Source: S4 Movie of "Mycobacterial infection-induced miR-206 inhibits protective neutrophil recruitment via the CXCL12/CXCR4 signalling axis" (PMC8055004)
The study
The authors use zebrafish embryos infected with Mycobacterium marinum to ask what the host microRNA miR-206 does in infection and in neutrophil behaviour. They lower miR-206 by injecting an antagomiR (an antisense blocker) at the single-cell stage; controls receive a scramble sequence.

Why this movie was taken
It is the non-infectious test of neutrophil migration. A miR-206 knockdown embryo was given a sterile tail fin wound, with no bacteria, and filmed live; a companion movie shows a control embryo. Neutrophils are green (transgenic lyzC:GFP); nothing else is labelled. Single panel. The printed clock, read as hours:minutes post wounding, runs from 01:00 to 22:19 over 302 frames, about 4 min apart if evenly spaced. Scale bar 100 µm. The wound edge is not marked in the frames.

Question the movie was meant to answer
How do neutrophils move and distribute over time after a sterile tail fin wound when miR-206 is knocked down, and does this differ from a control embryo?

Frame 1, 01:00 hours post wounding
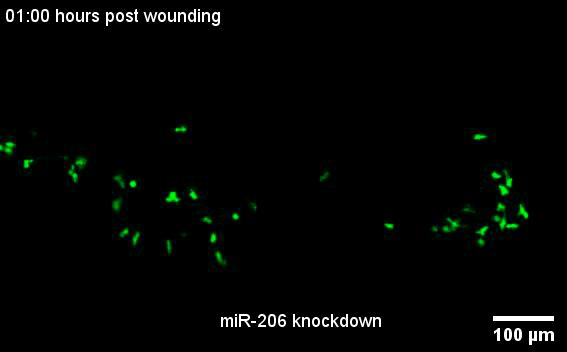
The system is the early innate response to sterile damage in a zebrafish embryo's tail. Neutrophils, reported by lyzC:GFP, are normally held in the caudal haematopoietic tissue, partly by Cxcl12 acting on Cxcr4. In other work, wounded fin epithelium releases hydrogen peroxide, lipid mediators and chemokines such as Cxcl8. Neutrophils polarise, crawl through the tissue to the cut, and over later hours many leave by reverse migration or die there. With miR-206 blocked since the one-cell stage and no bacteria present, the movie asks whether losing this microRNA changes recruitment, retention or departure.

At one hour, recruitment already appears to be under way. About fifteen neutrophils crowd at one end of the tissue, probably near the unmarked wound edge, and many are elongated or branched, as expected of crawling cells. A larger, looser group lies toward the presumed trunk side, probably in and around the haematopoietic tissue, mixing rounded and stretched cells. Only a couple occupy the roughly 300 µm between, perhaps in transit, though one frame cannot show direction. Nor can it show whether this early gathering exceeds normal; that needs the control embryo, and one animal per condition would only illustrate a difference.

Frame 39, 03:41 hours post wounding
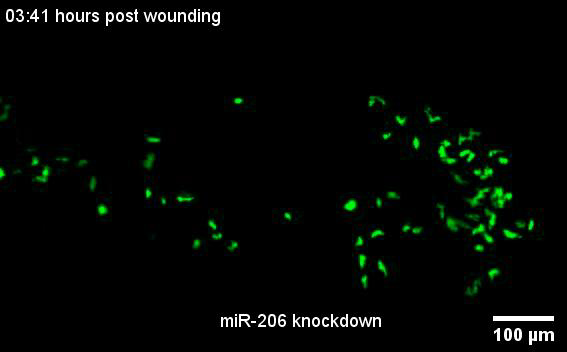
Recruitment is now in full swing: neutrophils have travelled from the presumed haematopoietic tissue toward the wound, more than doubling the distal crowd. A loose group left the trunk-side population and crossed the middle of the tail, mostly along one margin, gaining roughly 200 µm in about two hours as a population, though individual cells cannot be followed reliably. This supports the earlier guess that cells in the gap were in transit.

The arrivals form a curved band, probably along the cut, with others spread along both fin margins. Many are bent or branched and keep rearranging, so they are probably still crawling locally while wound attractants hold them there. Neutrophil-to-neutrophil signalling, such as LTB4 in other work, may add to the crowding.

About twenty cells remain trunkward despite these departures, and the total in view has risen, so more probably entered from beyond the field. Net departure from the wound is not yet apparent, and whether miR-206 loss alters this influx still requires the control.

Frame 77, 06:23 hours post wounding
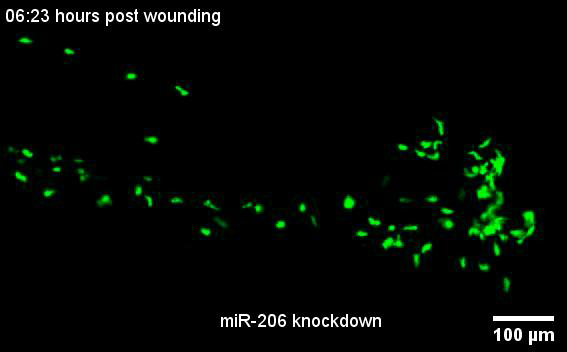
Neutrophils are now concentrating at the presumed wound as well as arriving there. By about five hours the loose curved crowd has tightened into a dense band, which persists with constant reshaping. Its cells touch so closely that they can no longer be counted. This fits swarming, in which early arrivals release LTB4 and draw in neighbours, but simple trapping at the cut edge would look similar.

Supply from the trunk probably continues: cells now string along the middle of the tail, while the haematopoietic-side group is not obviously depleted. A sparse file has also appeared along the opposite, probably dorsal, margin, but it is not a one-way route. Its foremost cell came within about 450 µm of the wound by 05:57, paused some ten minutes, then fell back about 130 µm by 06:23. Direction is unclear for most other cells, so some stragglers behind the band could be leaving.

Not every neutrophil responds: a rounded cell just short of the crowd and another trunkward seem to hold position throughout. In other work, recruitment peaks near six hours (PMC6684839), and no net dispersal is evident here yet.

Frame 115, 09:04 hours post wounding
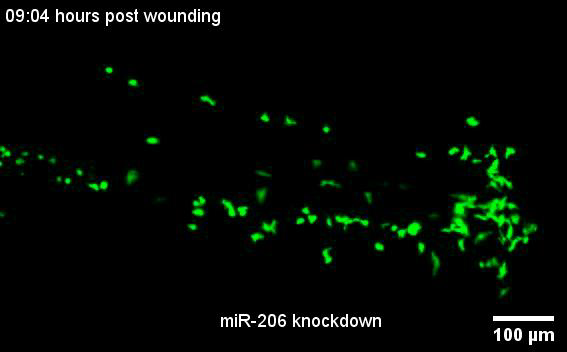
Neutrophil supply and local crowding both continue past the six-hour peak expected from other work, yet a few cells already crawl away from the wound. From about 06:56 a neutrophil at the dorsal edge of the crowd moved roughly 90 µm trunkward in a quarter of an hour. Between 07:35 and 08:09 another went about 120 µm the same way, at 3 to 4 µm per minute. They met cells coming from the trunk, so by about 08:09 the dorsal file spanned the gap through traffic from both ends, not as a one-way supply route. The other margin also filled, nearly continuously at 08:09, while small groups stayed trunkward.

The wound crowd itself proved unstable. It loosened by 07:18 into separable cells, spread trunkward as a wedge at 07:43, then by 09:04 was densest in its lower half. This fits short-lived swarms that dissolve and re-form as local attractants change, and it weakens the idea of simple trapping at the cut. Within the wedge, retrograde and incoming cells cannot be told apart, and no lasting dispersal followed.

One trunkward cell stayed fixed throughout, perhaps a resident, but the other apparently stationary cell, near the crowd, was not permanently so: it is gone from its place by about 07:43.

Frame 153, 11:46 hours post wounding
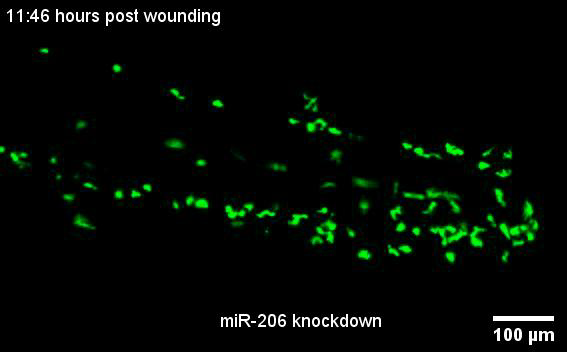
Neutrophils are now spreading out around the presumed wound, in the first loosening that lasts. The dense band broke up by about 09:30 into a dorsal and a larger ventral group, with few cells between them. The ventral cells partly regrouped near 10:50, but the continuous band did not return. By 11:46 its cells are mostly separable and reach some 200 µm trunkward, although several still line the distal rim.

The attractants that held the swarm together have probably weakened or become patchy. Early reverse migration would fit, but so would newcomers stopping short, and individual paths cannot be followed. Numbers in view are not obviously lower, which favours redistribution over mass death or clearance. The cells remain bent and branched, so they are probably still motile.

The ventral file now nearly joins the haematopoietic-side group, and dorsal cells still form a sparse trail. Either could carry traffic both ways. Whether miR-206 loss changes the timing of this dispersal needs the control.

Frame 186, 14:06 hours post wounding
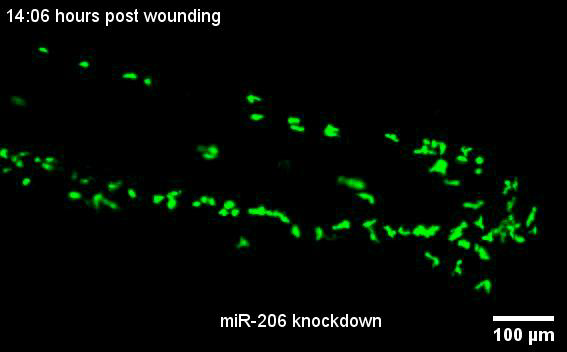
Neutrophils have clustered again, but set back from the wound, so the loosening seen at 11:46 still holds at the rim itself. By about 13:19 many had packed into two clusters, one dorsal and one ventral, behind the distal rim, which was then sparsely occupied. The area covered by neutrophils within 100 µm of the rim fell to about half its 09:00 level near 13:00, and only part of that returned by 14:06. Within 300 µm it changed far less, so cells have mostly shifted back a short way. Swarming signals such as LTB4 could be flaring at separate sites, though tissue boundaries could also gather crawling cells.

These clusters are again temporary: the ventral one loosens by 14:06 while neutrophils reappear in numbers along the nearby rim, probably through local exchange between the two. The dorsal cluster also opens up. Cells remain bent and branched, so they are probably still motile.

Ventral neutrophils now form an almost unbroken file from the trunk to the wound, perhaps guided by the caudal vein or haematopoietic tissue. The trunkward group looks fuller, which fits either returning cells or fresh supply. No net clearance from the wider wound region is evident.

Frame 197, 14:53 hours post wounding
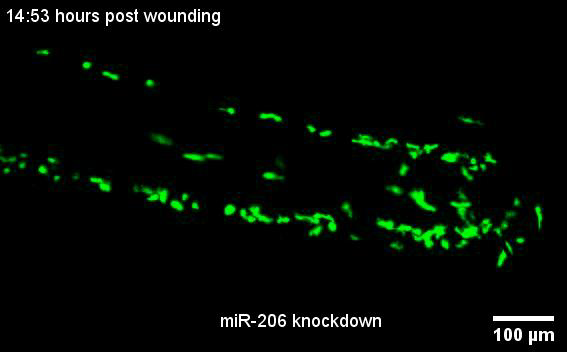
Neutrophils are redistributing along the tail again, with no clear net recruitment or clearance. The ventral rim group held until about 14:44, then thinned by 14:53, leaving most ventral cells packed just trunkward of the rim. This resembles the 13:19 pattern and fits attractant foci that repeatedly shift, although so brief a change could reverse.

The dorsal cluster stretched into a file along its margin, and the few cells in the ventral fin fold largely disappeared from there, perhaps by rejoining the main file. More elongated cells now lie between the two files, aligned with the tail axis as if using tissue boundaries as tracks. They could be departing or arriving; some are blurred, probably deeper, and cannot be followed.

The ventral file has broken into segments and the trunkward group looks slightly thinner, which gives no support to cells accumulating there on return. Two far-trunkward dorsal cells barely moved, so not every cell in that file is in transit.

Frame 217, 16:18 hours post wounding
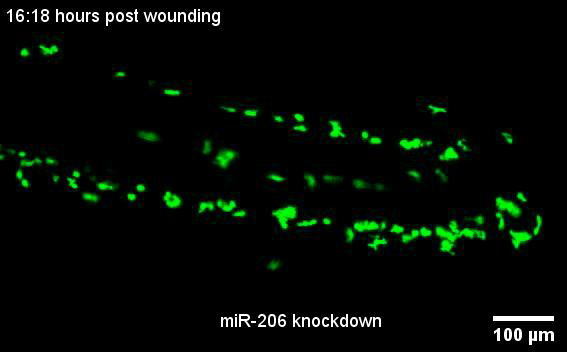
Neutrophils are still exchanging between the wound rim and the tissue behind it, but the area near the wound now looks less crowded. The rim thinning at 14:53 was brief, since cells spread along it again by 15:22. From about 15:35 many packed into a ventral rim cluster, which changed shape yet persisted to 16:18. A focus that lasts this long suggests that attractant, perhaps LTB4 from the neutrophils themselves, still holds cells there.

Elsewhere, dispersal may be starting. The scattered cells between the dorsal and ventral groups near the wound became sparse, the dense ventral patch stretched into a file by 16:18, and the distal dorsal group thinned. A line of dim, probably deeper neutrophils now lies along the mid-tail, but its direction is unresolved, and tight clusters hide cell numbers. The ventral fin fold gives clearer evidence. From 15:35 to about 15:52 two neutrophils there crawled trunkward, covering roughly 90 and 130 µm. One then waited until about 16:13 some 450 µm from the rim, and by 16:18 it was edging back toward the wound. Retreat of this kind fits the start of reverse migration, but it can be broken off.

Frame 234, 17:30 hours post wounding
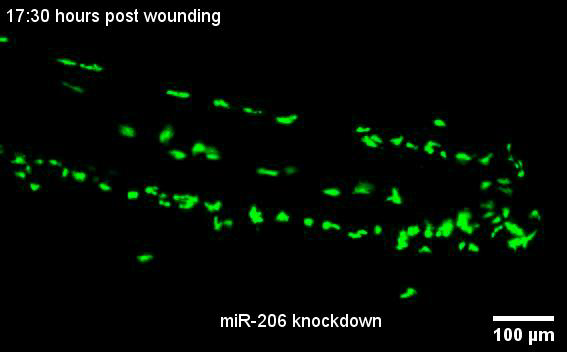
Neutrophils are re-engaging the presumed wound, which weakens my suggestion at 16:18 that dispersal was starting. The ventral rim focus filled with closely packed cells by 16:30, loosened trunkward into a wedge by 16:52, and briefly formed a ring at the rim around 17:04. By 17:17 it was a broad scatter of mostly separable cells. Swarm signals such as LTB4 probably keep flaring and fading, while the cells stay motile.

The dorsal file advanced to the distal rim, and by 17:17 to 17:30 a sparse arc of cells along the rim linked it to the ventral group, as if attractant persists along the cut.

Fin-fold traffic runs both ways. The cell that had paused there crawled woundward, about 210 µm between 16:18 and 16:39. A stream then left the ventral cluster for the fold between 16:43 and 17:04, and isolated cells near it lay up to 90 µm farther trunkward by 17:30. Another neutrophil dropped out of the ventral file far behind, about 550 µm from the rim, near 17:04 and crawled some 100 µm trunkward from 17:17 to 17:30. It was too distant to have come from that stream, so it shows trunkward crawling but not departure from the wound. Crowding near the wound shows no net clearance.

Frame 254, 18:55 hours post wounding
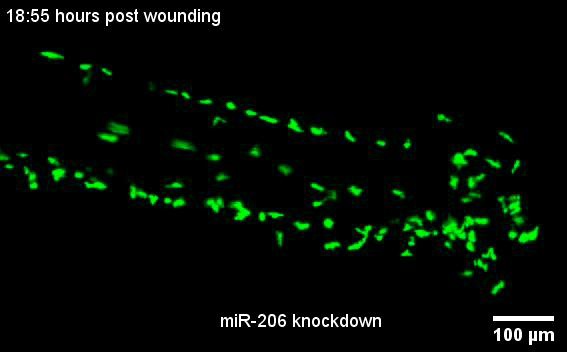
Neutrophils keep cycling between the presumed wound rim and the tissue just behind it, without net clearance. By 18:00 the sparse rim arc had become a nearly continuous line joined to a tightly packed ventral file. By 18:12 this had split into a rim column and a separate cluster set back from it. The ventral cells then loosened, while dorsal cells bunched near 18:42 and spread toward the middle by 18:55. Such short-lived foci fit recurring swarm signals, though tissue boundaries may shape them.

Along the tail, moving and settled cells are mixed. The gap in the dorsal file closed by about 18:12, and its cells are now strung out singly, stretched along the tail axis. At least five places in that file stayed occupied almost throughout, probably by the same parked cells, so a full file need not mean heavy traffic. More cells occupy the mid-tail.

The trunkward fin-fold neutrophil kept going, covering a further 225 µm or so from 17:30 to 17:56 at 8 to 9 µm per minute until it reached the trunkward edge of the view. This is the most persistent trunkward crawl so far, although it set out from the ventral file. Other fin-fold cells lay 250 to 300 µm from the rim at 18:00, and one apparently returned to within 100 µm by 18:17. Whether this prolonged occupation reflects miR-206 loss needs the control.

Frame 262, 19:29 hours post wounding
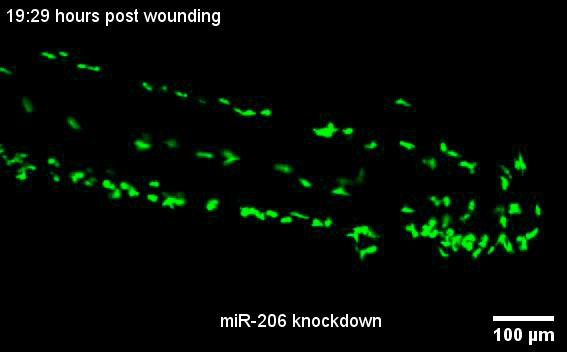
Neutrophils keep regrouping around the presumed wound, while some now appear to be moving trunkward through the mid-tail. The dorsal and ventral groups briefly joined across the fin near 18:59, then separated. The dorsal cells stretched into a sparse file by 19:25. The ventral ones packed together around 19:12 to 19:16, then spread distally into a row reaching the rim by 19:29. Recurring swarm signals such as LTB4 remain a plausible cause, with tissue boundaries shaping where cells line up.

The ventral fin-fold cells appeared progressively nearer the main group from 19:08 to 19:16, and the fold is empty by 19:29. They probably rejoined it, so this excursion does not look like departure.

In the mid-tail, the foremost dim, probably deeper neutrophils lay successively farther trunkward from about 19:08, advancing roughly 120 µm in 20 minutes. That crawling pace fits reverse migration, although different cells could have taken the lead. The wound remains crowded, so any exit is still modest or balanced by arrivals.

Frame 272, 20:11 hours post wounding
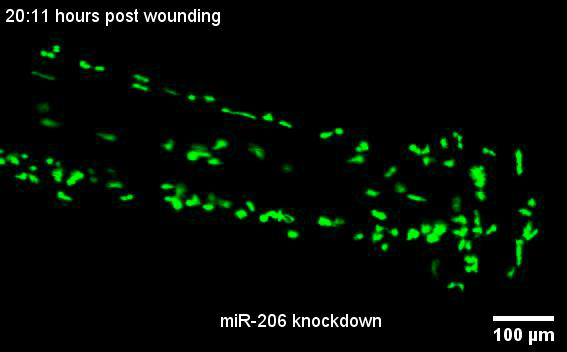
Neutrophils are still exploring the presumed wound rather than clearing from it, and their clustering has loosened into wider patrol. The tight ventral cluster of 19:37 broke up as dorsal cells formed a file reaching the rim by 19:42. By 20:03 mostly separate, bent cells filled the fin between the two groups. At 20:11 many line up in a dorsoventral column set back from the rim, while a few stretched cells lie along the rim itself. Attractant foci such as LTB4 have probably become weaker or more dispersed, though tissue boundaries could produce the same alignment.

An isolated neutrophil, apparently in the dorsal fin fold, appeared progressively nearer the wound between 19:37 and 19:50, at about 9 µm per minute if it is one cell, so woundward crawling probably continues.

The foremost mid-tail cells reached the trunkward edge of the view by about 19:33 and cannot be followed farther. Behind them dim, probably deeper cells cluster, holding roughly the same place from 20:03, and the steps that can be linked run both ways about equally. The mid-tail therefore seems to carry mixed traffic, and no net exit is evident.

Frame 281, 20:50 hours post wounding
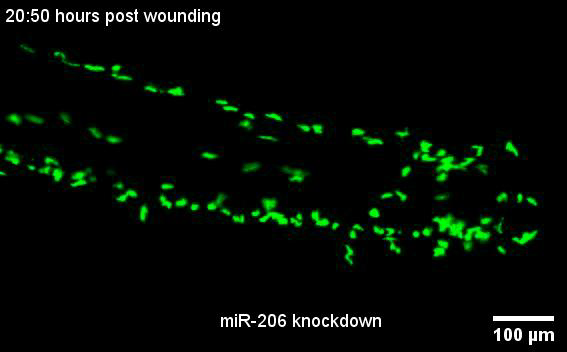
Neutrophils have pulled back from the presumed wound rim into paired foci just behind it, and one now gives better evidence of trunkward crawling. The rim line largely broke up by 20:24 as dorsal and ventral clusters formed. Cells then scattered between them and toward the rim around 20:37 to 20:41, before regrouping by 20:50. This fits renewed, short-lived swarm signals such as LTB4, so the loosening I noted at 20:11 did not last.

In the ventral fin fold, one isolated, branched neutrophil crawls steadily trunkward from 20:33, covering roughly 80 µm in 17 minutes. In the mid-tail, a dim, probably deeper pair keeps its spacing while lying successively farther trunkward between 20:37 and 20:50. If the cells are the same, they move at some 15 to 25 µm per minute, faster than the 4 to 10 µm per minute of neutrophils that can be followed elsewhere in this tail, so their identity is doubtful. Linked steps of other mid-tail cells run both ways.

The ventral file is almost continuous again, so arrivals may balance these exits; no net clearance is evident.

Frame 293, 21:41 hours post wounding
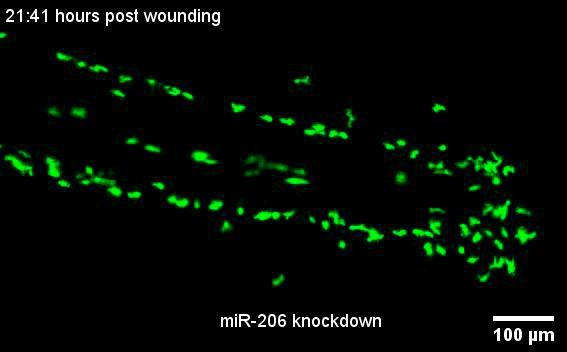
Neutrophils have re-engaged the presumed wound instead of completing the pullback seen at 20:50. The paired foci opened into a broad scatter, and by 21:07 some ventral cells had drawn together into a short-lived stretched patch. From 21:24 cells moved distally, forming a curved line along much of the rim by 21:32. By 21:41 this had split into a compact dorsal cluster and a ventral group of mostly separable, bent cells, both near the rim. Renewed attractant along the cut, perhaps including LTB4, would explain this return.

The fin folds show wandering more than exit. A ventral fin-fold neutrophil emerged beside the ventral file near 20:58 and went about 95 µm trunkward by 21:15. It then turned back and covered as much ground woundward by 21:28, at about 7 µm per minute each way, after which a second cell in the fold makes identity uncertain. It appeared too far from the 20:50 fin-fold cell to be the same, so that cell's departure remains unproven. Two neutrophils now sit alone in the dorsal fin fold.

More cells line the mid-tail, but their direction is unresolved. No net clearance is evident.

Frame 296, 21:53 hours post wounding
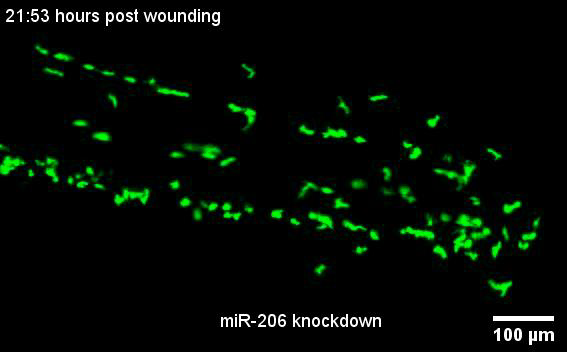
Neutrophils are dispersing from the dorsal wound focus, and several appear to be heading back toward the trunk, a clear sign of local departure. The compact dorsal cluster came apart by 21:45. Two isolated dorsal fin-fold cells then crawled trunkward in step, covering roughly 85 and 95 µm in 12 minutes, and a third followed out of the loosened cluster area. Such persistent, same-direction crawling fits reverse migration, so my "wandering more than exit" no longer describes the dorsal fold, though their final destination is unknown. In the mid-tail, the dim, probably deeper group also lies farther trunkward, but its members are less certain.

Other neutrophils still favour the wound. The ventral fin-fold cell continued woundward after 21:45 at about 10 µm per minute. Ventral cells formed a short column by 21:49, then packed just behind a sparser rim, probably around another transient attractant focus. Exit and attraction therefore coexist, without evident net clearance.

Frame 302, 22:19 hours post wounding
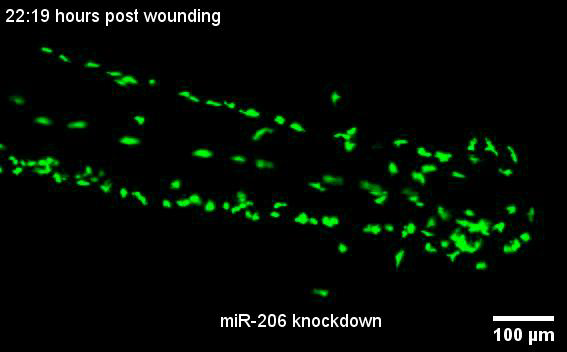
Neutrophils end the movie still occupying the presumed wound, with departure and return running side by side. The lead dorsal fin-fold cell crawled about 75 µm farther trunkward by 22:06, then apparently merged with the dorsal file by 22:10. This supports local reverse migration. Its followers did not complete the trip. The second stalled near 21:57 and was no longer distinct by 22:06, while the third apparently reversed after 21:57 and lay some 100 µm nearer the wound by 22:10. Another cell near the dorsal file lingers in a small area. I therefore overstated shared departure at 21:53.

Ventral traffic is equally mixed. The fin-fold cell nearest the wound rejoined the ventral crowd around 22:06, while one farther trunkward crawled woundward until then, turned, and retreated at roughly 6 µm per minute. Ventral cells lined up in a column at 22:15 and packed again by 22:19, while stretched cells held the dorsal rim, so short-lived swarm signals such as LTB4 probably persist.

Both files remain well populated. The last 100 µm before the rim is less crowded than at its 06:30 to 09:00 peak, by about a third, but the surrounding 300 µm is as full as before, so neutrophils have spread back without clearing. Altered Cxcl12–Cxcr4 signalling could contribute, but attributing this to miR-206 loss needs controls and replicate embryos.

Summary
Damaged fin epithelium is known to release attractants, which draw neutrophils from haematopoietic tissue; many later leave by reverse migration or die. Here lyzC:GFP neutrophils were already gathering near the presumed wound at 01:00, about fifteen of them, with the middle of the tail nearly empty. By 03:41 that crowd had about doubled, and from about 05:00 to 06:23 it formed a dense band. A few cells crawled back along the dorsal margin from about 07:00. The band broke up by about 09:30, and the last 100 µm before the rim stayed less crowded for the rest of the movie, at about half its peak by 13:00 and two-thirds at the end. The surrounding 300 µm did not empty. Behind and along the rim, clusters formed and dissolved, typically within minutes to tens of minutes (13:19, 15:35 to 16:18, 18:12, 20:50), consistent with recurring swarm signals such as LTB4. Single cells crawled both ways in the fin folds, most persistently one that went about 320 µm trunkward from 17:17 to 17:56. At 22:19 the wound area was still occupied and far more neutrophils lay along the tail than at 01:00.

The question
The movie describes the knockdown embryo well: early recruitment (01:00 to 06:23), lasting thinning at the rim itself after 09:30, and a wider wound region still full at 22:19. Local departure and return ran together, so persistence probably reflects exchange as well as retention. Overlapping cells prevent exact counts, the wound edge is unmarked, and most paths cannot be followed.

The companion control embryo (S3 Movie) looks different. It showed roughly 18 neutrophils at 01:00 against 37 here, and about 70 against 100 at the end. Taking the most distal cells as the wound edge, it held about 13 cells within 200 µm at 06:23 against 34 here, or 30% against about half of the cells in view; by 22:00 both embryos had about a third. The control formed no dense band at that edge. A band gathered some 350 to 450 µm behind it around 05:00 to 08:00, and from about 11:00 a ventral cluster, also set back, persisted to the end. The pair therefore fits stronger early gathering at the wound with miR-206 knocked down. With one embryo each, different starting numbers and framing, and drift in the control, this remains an illustration; replicate embryos and counts in a defined wound region are needed.

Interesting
First, neutrophil clusters near the wound repeatedly formed, moved and dissolved long after the initial influx, whereas the control's ventral cluster persisted. Transient clusters that dissolve and re-form have been seen in some wounded wild-type larvae in the first six hours (PMC8298094), so swarm signals may keep reigniting. I am confident of the regrouping but unsure of its cause. Blocking LTB4 synthesis or its receptor, while imaging neutrophil calcium, would test it.

Second, neutrophils in view rose nearly threefold and filled the tail (compare 01:00, 11:46 and 22:19). The rise is fairly certain, although reporter brightness also grew a little. The control rose about fourfold, so the increase itself does not need miR-206 loss. Entry from outside the field, new production or newly activated reporter could explain it. Photoconverting trunk neutrophils and labelling proliferating cells would separate these.

Third, neutrophils kept to narrow lines along the tail axis: the dorsal file, the denser ventral file, and thin mid-tail tracks used again and again. Several places in the dorsal file stayed occupied for over an hour (17:30 to 18:55), so the files hold parked cells as well as traffic. Vessels, muscle boundaries or matrix may guide and hold them. The alignment is clear, the guide a guess. Imaging with vessel and muscle reporters, and tracking individual cells at shorter intervals, would identify the track and the direction of traffic.

